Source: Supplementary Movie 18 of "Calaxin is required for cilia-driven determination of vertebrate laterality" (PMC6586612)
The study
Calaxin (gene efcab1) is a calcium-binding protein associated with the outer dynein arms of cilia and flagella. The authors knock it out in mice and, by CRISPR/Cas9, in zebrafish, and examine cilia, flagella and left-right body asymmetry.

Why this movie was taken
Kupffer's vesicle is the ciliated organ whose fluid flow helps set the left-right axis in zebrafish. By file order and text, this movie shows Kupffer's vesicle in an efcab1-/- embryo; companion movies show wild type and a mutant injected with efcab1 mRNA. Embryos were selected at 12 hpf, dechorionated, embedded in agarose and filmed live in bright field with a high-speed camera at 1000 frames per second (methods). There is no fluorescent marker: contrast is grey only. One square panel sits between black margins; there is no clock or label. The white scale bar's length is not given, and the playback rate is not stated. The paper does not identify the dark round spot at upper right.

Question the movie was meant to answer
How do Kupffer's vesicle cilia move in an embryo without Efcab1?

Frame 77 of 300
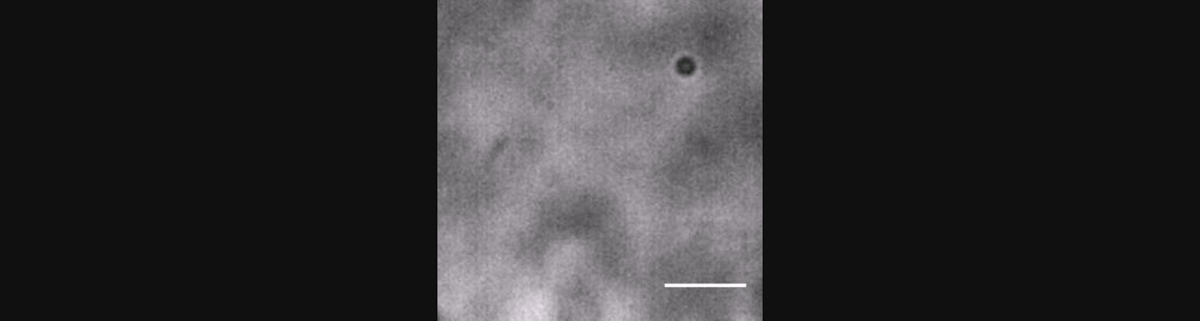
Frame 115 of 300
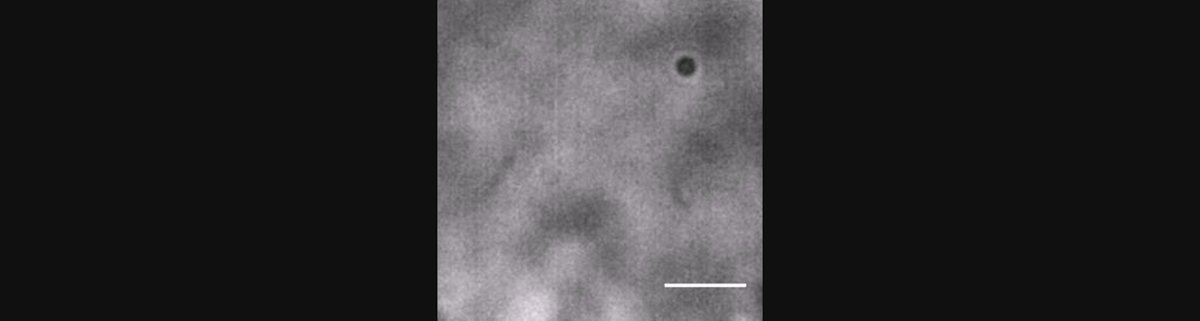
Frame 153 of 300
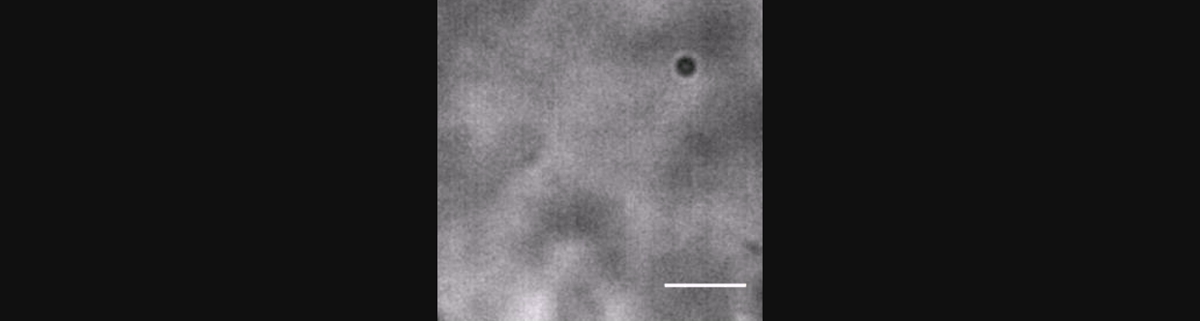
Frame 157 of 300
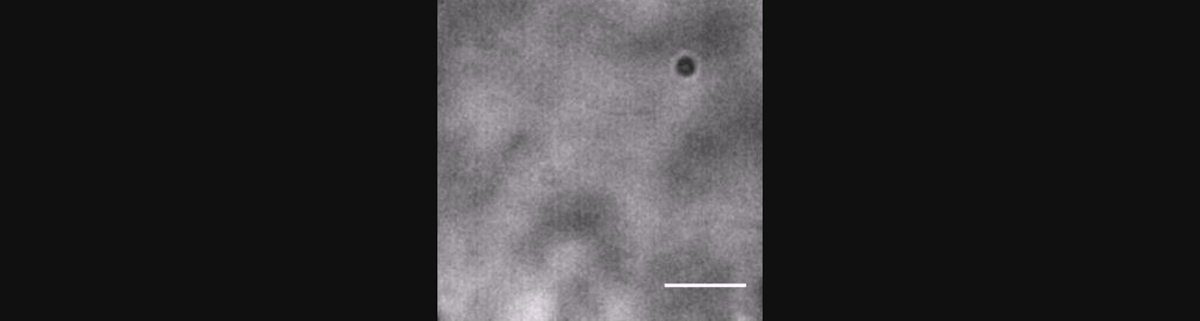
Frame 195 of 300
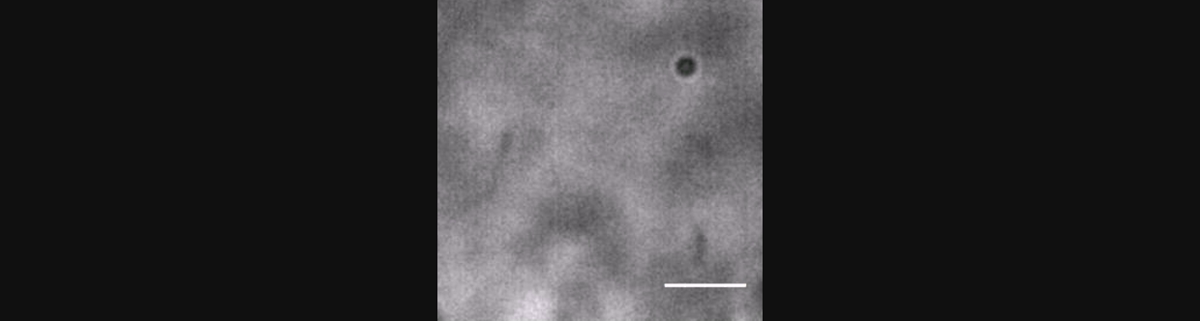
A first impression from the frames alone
The clockwise turn of the second cilium seems faster and lies in a different place from its counterclockwise turns. During the clockwise spell, end-on marks recur near frames 52 and 91, about 40 frames apart, and the path stays on the side away from the first cilium. After the change near frame 98, counterclockwise turns take about 53-60 frames (end-on near 120 and 180, edge pose near 153 and 206), and the shaft also sweeps through the upper side and the side nearest its neighbour. So direction, speed and path position all change together. Cilia normally keep one rotation sense, which is usually attributed to axonemal chirality, so a lasting change of sense would be notable. A projection effect is possible: if the cone axis lies nearly across the line of sight, a small change in tilt can flip the displayed sense without any true reversal. Only one clockwise turn is available.

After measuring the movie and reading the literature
Mutant cilium wanders, changing the sense it circles
In the one calaxin-mutant fish embryo filmed, both visible left-right-organ cilia changed the sense in which they appeared to circle, but the short clockwise turn singled out here is a smaller loop at similar tip speed, not a faster gear.

The test that would settle true reversal, three-dimensional tracking, cannot be run on this movie. What follows concerns displayed sense.

The second cilium can be followed well once the static background is removed. The first reader saw a real thing: a short clockwise loop right of the base, then from about frame 97 wider counterclockwise turns that also cover the upper and left sides. The timings hold, about 36-40 frames clockwise and 52-60 counterclockwise. Windows of about one turn confirm a single change: 6 clockwise, then 14 counterclockwise of 21.

The claim that speed changes too does not hold. Tip and centroid speeds in the clockwise spell lie within the counterclockwise range. The clockwise turn is short because its path is short, about 200 pixels against 330-410. Below one turn the motion is messier: a counterclockwise sweep back along the same arc at 17-35 and a backward excursion near 220-250 that stretches one circuit to about 86 frames. The neighbour changes sense several times, out of step. So displayed sense changes in 2 of 2 mutant cilia, in one embryo.

Controls mostly behave. A face-on wild-type cilium turns 13 times in one sense, about 43 Hz at 1 ms per frame. Tip loops keep one sense in 3 of 4 control cilia, including both rescued ones. The fourth, an oblique wild-type cilium, is mixed, which counts against trusting displayed sense alone. For this cilium a projection flip looks less likely, because it covers nearly every direction and passes end-on with similar dark marks in both spells, but it is not excluded. Whether the clockwise loop encircles the base is undecided.

The best account is an irregular, slow path whose loops vary in size, centre and sense. Two discrete modes cannot be ruled out from a single clockwise spell. The molecular cause, weakened outer-arm dynein docking, is inferred from sperm and untested here.

The source paper already reports and plots irregular beating in most mutant cilia, and calls this movie abnormal helical movement with less bending; mouse node tip tracks are also disordered. Later papers use the same class, as do other dynein-assembly mutants. No passage read discusses sense within one cilium; in Rsph4a mice it differs between tissues. What is left as new is a modest detail: alternating displayed sense in two cilia. Constant sense in three dimensions would refute it.

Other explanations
1. Projection flip with constant true sense (about 0.15). The deciding test, 3D tracking, cannot be run. For: one focal plane; an obliquely seen wild-type cilium gives mixed displayed sense by the same measure. Against: this cilium sweeps nearly all directions and passes end-on in both spells with similarly dark marks (44-48 grey levels at frames 53-56, 47 at 90, 46 at 121, 44 at 257), which suggests, but does not prove, the same hemisphere; a flip needs the axis to cross the image plane.
2. Two discrete modes, short clockwise and long counterclockwise (about 0.1). For: one-turn windows show a single clockwise-to-counterclockwise change. Against: equal speed; a counterclockwise sweep at 17-35; counterclockwise periods of 52 to ~86 frames; the neighbour alternates instead. Only one or so clockwise circuit exists.
3. Tracking or edge artefact (under 0.05 for the change at ~97): tip at x~722-731, away from the edge, sequence visible by eye; tip and centroid agree. The turn at 33-37 is partly at the edge.
4. Coupling to the neighbour or embryo movement (under 0.05): cilia ~215 px apart, changes not in consistent step; variation confined to the cilia.

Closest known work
Nearest: PMC6586612 (source; passages, Figs 4-5 opened): same cilia, irregular class. Left as new: displayed sense alternates within single mutant cilia (2 of 2), and the short turn is a small loop rather than a faster one. PMC10139691 (opened, passages): calaxin-/- slower or irregular, armc4-/- slower, irregular or immotile; kymographs; no sense found. PMC11178939 (opened, passages): calaxin-/- irregular or quiescent, rescued by wild-type or E130A mRNA; no sense found. PMC6008050 (opened, passages): PIH mutants, rotating/irregular/immotile; no sense found. PMC7147805 (opened, passages): Rsph4a knockout mice, trachea cilia clockwise, oviduct cilia anticlockwise, ependymal cilia mixing rotation and planar beating; sense differs between tissues, not within one cilium. PMC12633728 (opened, passages): nothing on cilium sense. PMC12053360 (abstract only): Chlamydomonas uni1 cell rotation, live mostly counterclockwise, demembranated more clockwise.

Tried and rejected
Centroid phase as a test of sense in oblique cilia: rejected, since regular wild-type and rescued cilia fail it; the tip-loop test in a check replaced it and recovers one sense in both rescued cilia but not in the oblique wild-type cilium. Winding about the base during the clockwise loop: undecidable; base fits differ between spells, (694,232) against (692,222), and winding flips within a few pixels. Net heading over the whole movie: not used alone because end-on and turning points add jumps. Mouse Movies 14 and 15 viewed, not tracked. My first claim of 'no single switch' was narrowed: at one-turn scale there is one.

